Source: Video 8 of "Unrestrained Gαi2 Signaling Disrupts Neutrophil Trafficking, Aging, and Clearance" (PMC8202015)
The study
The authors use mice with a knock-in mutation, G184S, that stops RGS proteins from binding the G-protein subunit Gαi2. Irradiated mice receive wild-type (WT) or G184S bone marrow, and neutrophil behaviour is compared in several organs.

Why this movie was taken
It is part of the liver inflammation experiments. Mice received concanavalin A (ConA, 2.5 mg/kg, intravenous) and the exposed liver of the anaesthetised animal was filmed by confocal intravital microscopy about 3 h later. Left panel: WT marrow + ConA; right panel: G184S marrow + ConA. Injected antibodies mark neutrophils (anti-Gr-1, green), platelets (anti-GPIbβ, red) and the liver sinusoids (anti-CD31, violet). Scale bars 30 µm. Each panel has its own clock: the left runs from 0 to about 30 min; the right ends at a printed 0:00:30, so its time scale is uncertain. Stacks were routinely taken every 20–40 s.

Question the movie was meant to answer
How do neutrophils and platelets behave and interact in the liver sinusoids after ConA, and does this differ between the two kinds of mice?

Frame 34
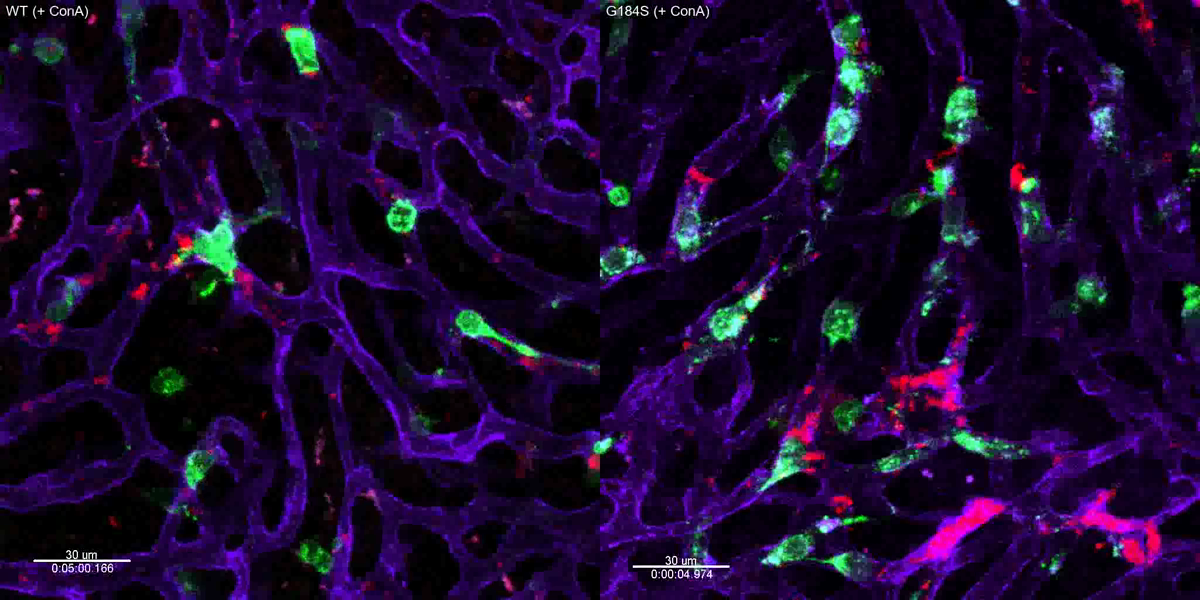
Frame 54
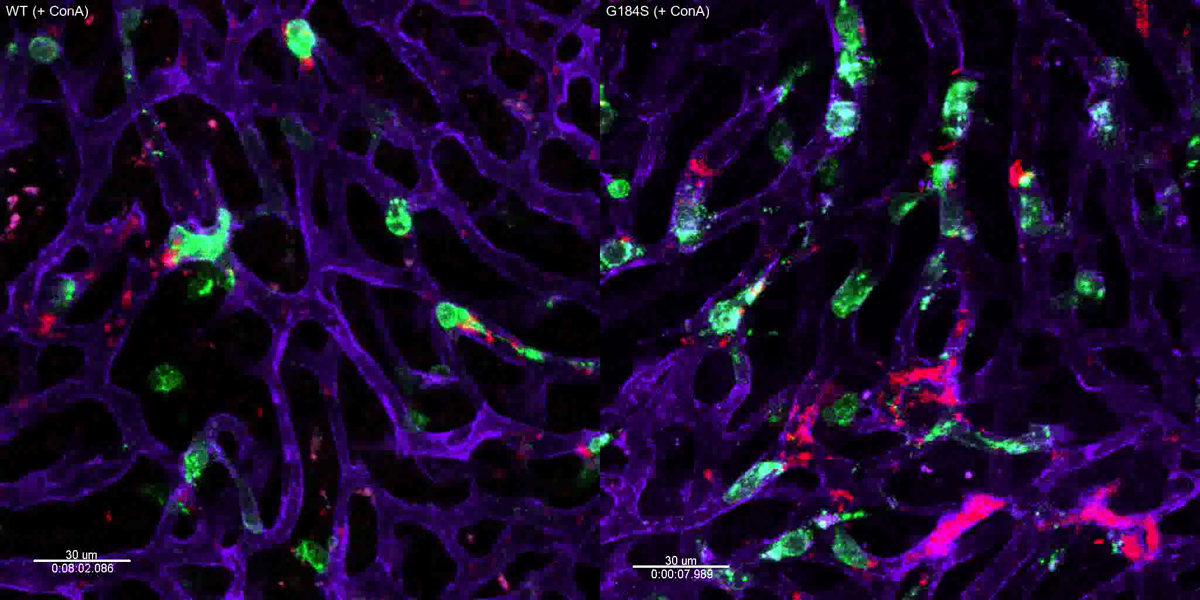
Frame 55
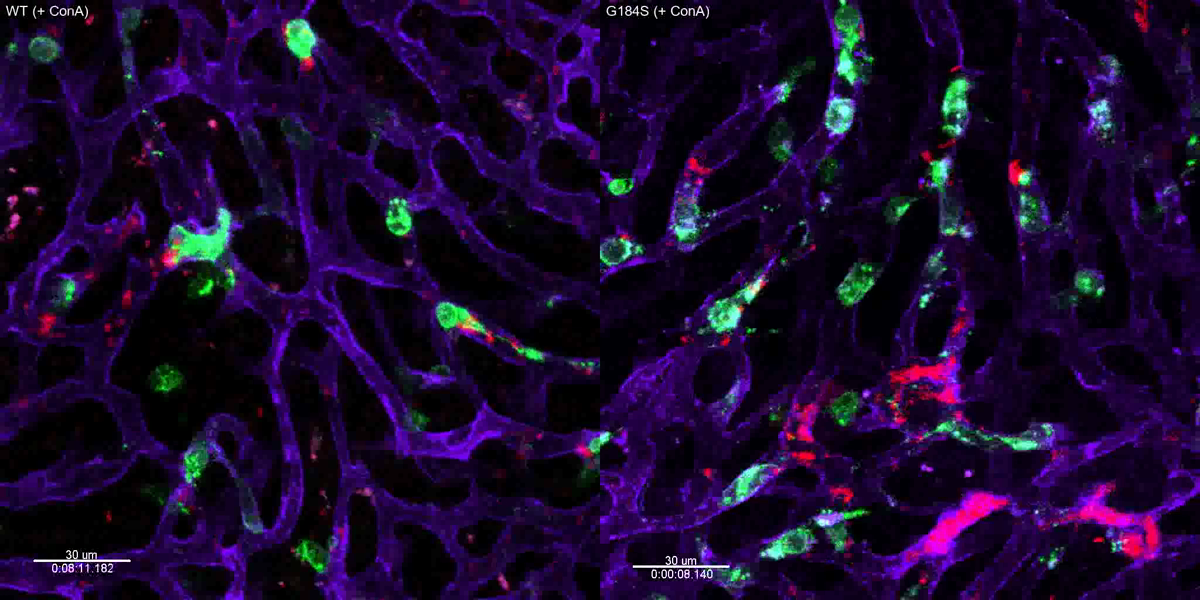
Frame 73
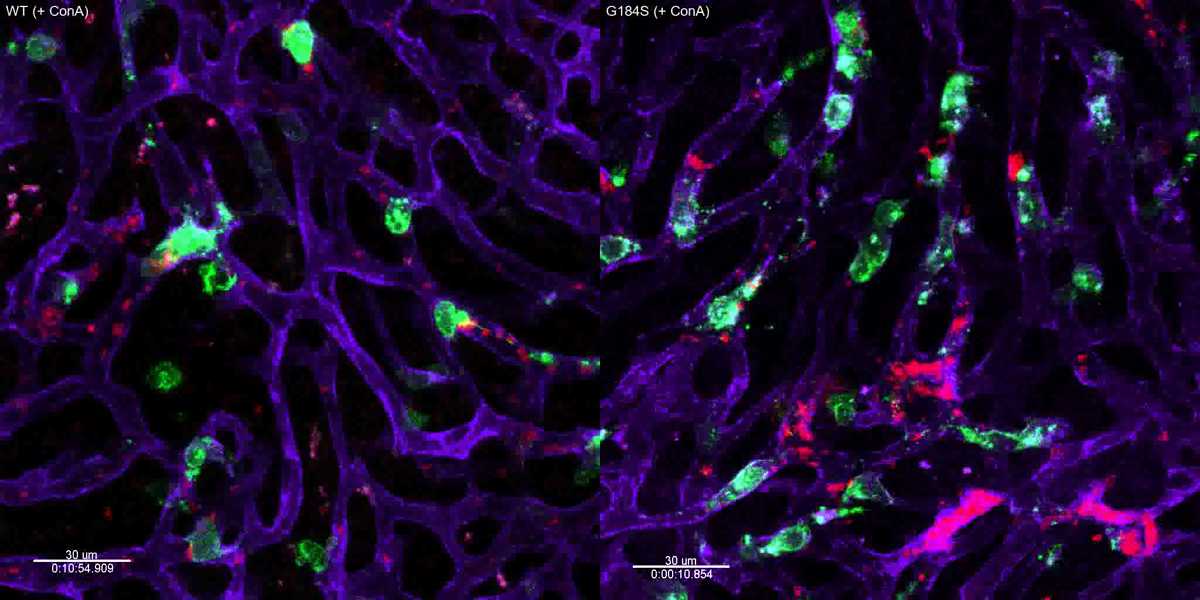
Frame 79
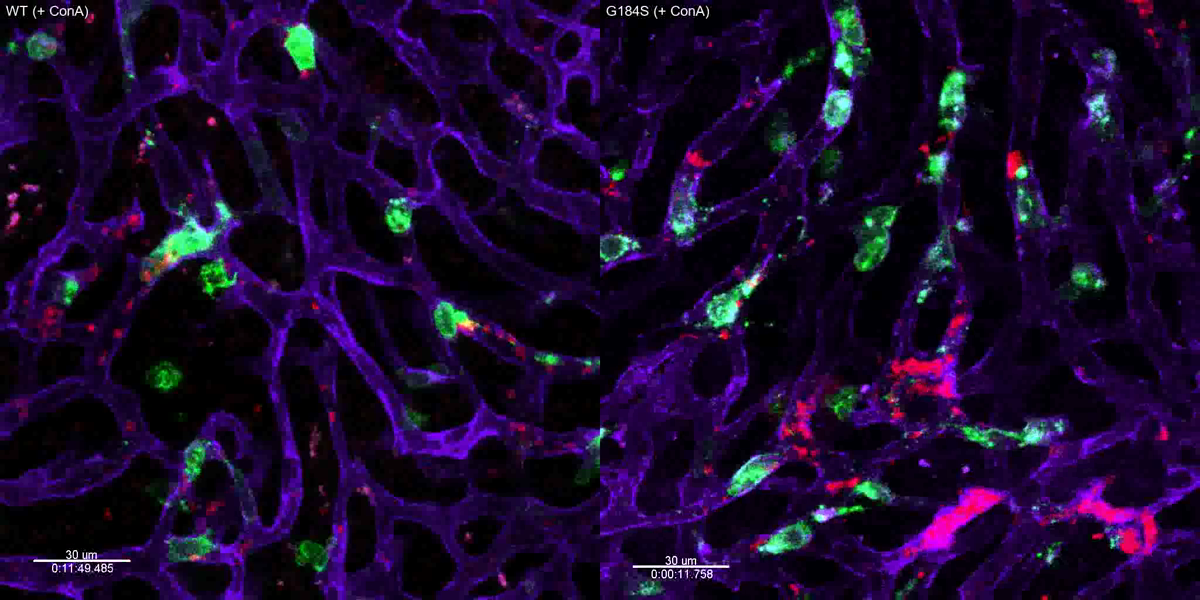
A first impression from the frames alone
A WT neutrophil repeatedly exchanges front and rear. Seen: this bright cell swells and narrows at alternate ends, sends a foot into the junction, withdraws it and repeats without net progress, most strongly after about frame 114. Neighbouring cells and vessel walls do not follow it. The notes estimate a switch about every 100 s, sampled at about 27 s. Inference: an internal polarity oscillator (Rho GTPases and contractility), opposing chemokine cues at the junction, or a squeeze point that reflects the cell could explain it. Sustained reversal in vivo in WT deserves quantification and a comparison with G184S.

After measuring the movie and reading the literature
Trapped liver neutrophil keeps swapping front and back
In the inflamed liver of a control mouse, one white blood cell lodged between two vessel junctions swapped its front and back at all 11 turns measured over about 11 minutes, going back and forth roughly every 107 seconds; what sets this rhythm was not tested.

One bright WT neutrophil sits in a short sinusoid segment joining two junctions. I reduced the 200 frames to 69 real stacks about 26.6 s apart, corrected slow drift and followed both ends of the cell along the vessel.

What is seen has two stages. Up to frame 97 a broad, almost fixed upper end stays put while the lower end pulses down the vessel about every 80 s; this stage is weak and depends on the window chosen. The cell then moves about 10 µm down. From about frame 120 the whole cell shuttles over 8-9 µm at near-constant length, with a cycle of about 107 s. At 11 of 11 late turns the end that has just advanced is the dim, rounded one. Front and rear therefore do exchange, which argues for active repolarisation rather than a plug sloshing in plasma, although flow was not imaged. No wall, platelet stream or other neutrophil keeps step.

How regular is it? In the best window p=0.003; with window and period searched p is 0.007-0.055, and the score falls when neighbouring frames are added. The cell was picked by eye and is 1 of 3 motile long-lived tracks in the panel; the other two are not rhythmic.

What sets the rhythm is untested. I could test one part: free random reversals are too irregular (P 0.0005-0.001), but a walker that just turns round at both ends of an 8 µm range is as regular as this cell (P 0.43-0.83). An internal clock is thus not needed. Chemokine cues at the two junctions remain possible. With only 3-4 samples per cycle, aliasing cannot be closed off.

Two corrections to the first reading: about 100 s is a full cycle, not a switch; and the cell did make one net step.

It was not shown to repeat. In Video 7, four WT candidates at about 180 s do not beat noise; one Video 9 track is untested. G184S could not be compared.

The source paper does not describe it in the passages read, Figure 6 or Supplementary Figure 7. Neutrophils oscillating between opposing gradients in vitro (PMC3897492) and quasi-periodic motion on bounded lanes (PMC7153896) are known. What is left is one case inside a living liver vessel: a new case of a known kind, worth refilming at 2-5 s with a flow tracer and an actin reporter.

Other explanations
1. Internal polarity oscillator (first reader). For: regular; period about 80 s then about 107 s without following any imaged external rhythm. Against: a reflecting walker gives the same regularity; the 80 s stage is weak and one-ended. Molecular test impossible here. 20% as main timekeeper.
2. Opposing chemokine cues at the junctions. For: neutrophils oscillate in opposing IL-8/LTB4 gradients in vitro (PMC3897492). Against: no cue was imaged. 20%.
3. Passive sloshing by plasma pressure. For: platelets at both ends; both ends move together; flow not imaged. Against: the rounded dim lobe changes ends at 11 of 11 late turns; no other vessel is in step. 12%.
4. Free random reversals. Against: P 0.0005-0.001. For: generic AR(1) noise with a full search is borderline (p about 0.05), before any allowance for having chosen 1 of 3 motile tracks. 15% for the regularity; the reversals themselves are not in doubt.
5. Aliasing of a faster rhythm (true period about 35 or 21 s, needing about 27-45 µm/min; inference). Against: walls do not move. Cannot be excluded without faster imaging. 7%.
6. Drift, focus or compression. Drift is slow and monotonic; neighbours do not follow. Under 2%.

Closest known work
Nearest opened: PMC3897492 (passages): primary neutrophils migrate back and forth in opposing IL-8/LTB4 gradients. Same: repeated reversals of neutrophils. Differs: in vitro, imposed gradients, tracked up to 80 min and scored by centre-line crossings. LEFT AS NEW: one neutrophil doing this inside a liver sinusoid in a living mouse, with front exchange at each turn and a roughly 107 s cycle.
PMC7153896 (passages): quasi-periodic pole-to-pole migration on microlanes. Same: bounded track, repolarisation at the ends. Differs: MDA-MB-231 cells, about 100 min reversal times, 120-270 µm lanes; oscillation lost at 70 µm.
PMC8595366 (passages): optogenetically forced reversal of HL60 cells in channels; imposed, not repeated.
PMC7220926 (passages): branch choice at capillary bifurcations, including liver; no oscillation in the passages read.
PMC12629209 (passages): oscillating membrane potential in zebrafish neutrophils; not front-rear exchange.
PMC10553818, PMC7380942 (abstracts only): local Rac inhibition and Rac/Rho oscillation.
Ten searches of titles and abstracts gave no report of regular reversal of an intravascular neutrophil.

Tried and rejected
Drift and compression: rejected. Synchrony with walls, platelets or other neutrophils: none at |r|>0.7. The broad band-power map lit up every active cell and was dropped. The pixel comb map picked out this cell in Video 8 WT, but its phase-randomised limit (0.69) exceeded the cell's own score (0.56), so it is not used as a significance test. Track comb: this cell ranks first in Video 8 WT (0.62, 108 s) but a nearly static cell (sd 0.24 µm) scores 0.61, and a merged-looking G184S track in Video 7 scores 0.67 at sd 0.25 µm, so the score needs the amplitude cut. The other two motile Video 8 WT tracks do not beat noise (p 0.32 and 0.49). Simple memoryless reversal: rejected; need for an internal clock: not supported, since a reflecting walker suffices. Fourier peak of the end-dimness signal alone is not significant (p 0.13-0.18). Platelet signal at the cell ends versus position: inconsistent. WT versus G184S frequency: could not be compared.

